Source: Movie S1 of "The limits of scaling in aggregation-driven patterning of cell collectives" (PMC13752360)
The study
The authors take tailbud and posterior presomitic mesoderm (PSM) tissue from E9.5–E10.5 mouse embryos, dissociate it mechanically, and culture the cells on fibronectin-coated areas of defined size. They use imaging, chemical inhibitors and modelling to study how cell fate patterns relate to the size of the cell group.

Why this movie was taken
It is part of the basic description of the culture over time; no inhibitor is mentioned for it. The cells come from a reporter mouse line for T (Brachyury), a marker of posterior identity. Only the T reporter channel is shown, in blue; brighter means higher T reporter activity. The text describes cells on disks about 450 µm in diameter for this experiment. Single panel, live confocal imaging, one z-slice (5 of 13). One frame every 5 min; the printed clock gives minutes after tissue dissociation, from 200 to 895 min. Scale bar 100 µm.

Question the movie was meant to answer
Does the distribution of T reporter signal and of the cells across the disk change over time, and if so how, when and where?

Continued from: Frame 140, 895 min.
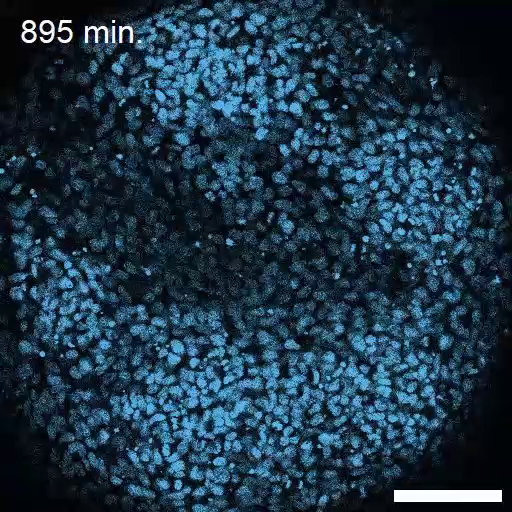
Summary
Tailbud and posterior PSM cells, incompletely mixed after dissociation, developed regional differences in T on a fibronectin disk, without the embryo's axis. At 200–275 min T reporter marked nuclei from middle to rim, with one broad stronger patch already above the centre. From about 275 to 475 min the interior dimmed, forming a low-T territory from the upper left into the middle; by 460 min high-T cells made an incomplete arc around it. Between 500 and 600 min the upper lobe's inward tongue faded and two lower patches fused. Until 895 min the groups kept gaining reporter and mostly enlarged. Upper lobe and right flank separated to about 765 min, then partly rejoined.

In the embryo, Wnt and FGF sustain T, and cells lose it as they leave the tailbud. Here, nuclei that could be followed in the interior and the tongue dimmed largely in place, while nuclei in the strong groups tended to brighten. Divergence of T level within cells therefore contributes. Nuclei stayed motile, moving about 6 µm in 30 min, so local sorting may add. Nuclear spacing stayed near 12 µm, giving no evidence that the groups compacted. Probable divisions continued in both states.

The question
Yes, the T reporter distribution changes. Coarse contrast across the disk doubles steadily from 200 to 895 min. Interior nuclei lose about a third of their signal, mostly by 475 min; nuclei in the upper and lower groups gain roughly 20–30%. These opposite changes cannot be one uniform change in display brightness. The result is a low-T interior with several high-T groups near the rim; the upper left stays low. Cells redistribute less: margin notches fill, the outline becomes rounder and about 5% larger after 600 min, gaps open and close, and low-T nuclei still occupy the interior.

The movie answers the descriptive question for T clearly, but cell distribution only partly: one slice misses height changes, and T-negative cells are invisible. It supports local T loss but cannot exclude sorting. In a companion culture with movement arrested by JLY, T stayed mixed without growing regional contrast to about 485 min, consistent with a need for movement, although the drug may also alter signalling.

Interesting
1. The "ring" is better seen as several high-T patches around a low-T middle, with nearest centres about 150–240 µm apart. A second colony and large wells in companion movies also form patches or islands rather than a ring. Reaggregated mouse PSM elsewhere forms foci with T at their centres, about 242 µm apart; cells sort by origin there, but sorting is not required for foci (PMC4752819). High confidence for patches here, low for a shared mechanism. Test by varying disk size, tracking cells and perturbing cadherins or myosin.

2. Patches can fuse: the lower two joined around 550 min, and the upper lobe and right flank became bridged after 770 min. A recurrent pocket (610–840 min) lies near the lower seam, perhaps a mechanically weak junction or a place of T-negative cells; low confidence in the cause. Label membranes and all nuclei, photoconvert border cells and ablate junctions with a laser.

3. High-T cells do not reach the whole rim. Weaker nuclei lie outside them at the lower-left, right and upper-right margins (460, 650, 795, 895 min). Edge cells may lose T through spreading, tension or altered signalling, or may sit lower in the slice. Moderate confidence in the pattern, low in the cause. Test with full z-stacks, a ubiquitous nuclear label and Wnt/FGF activity reporters.

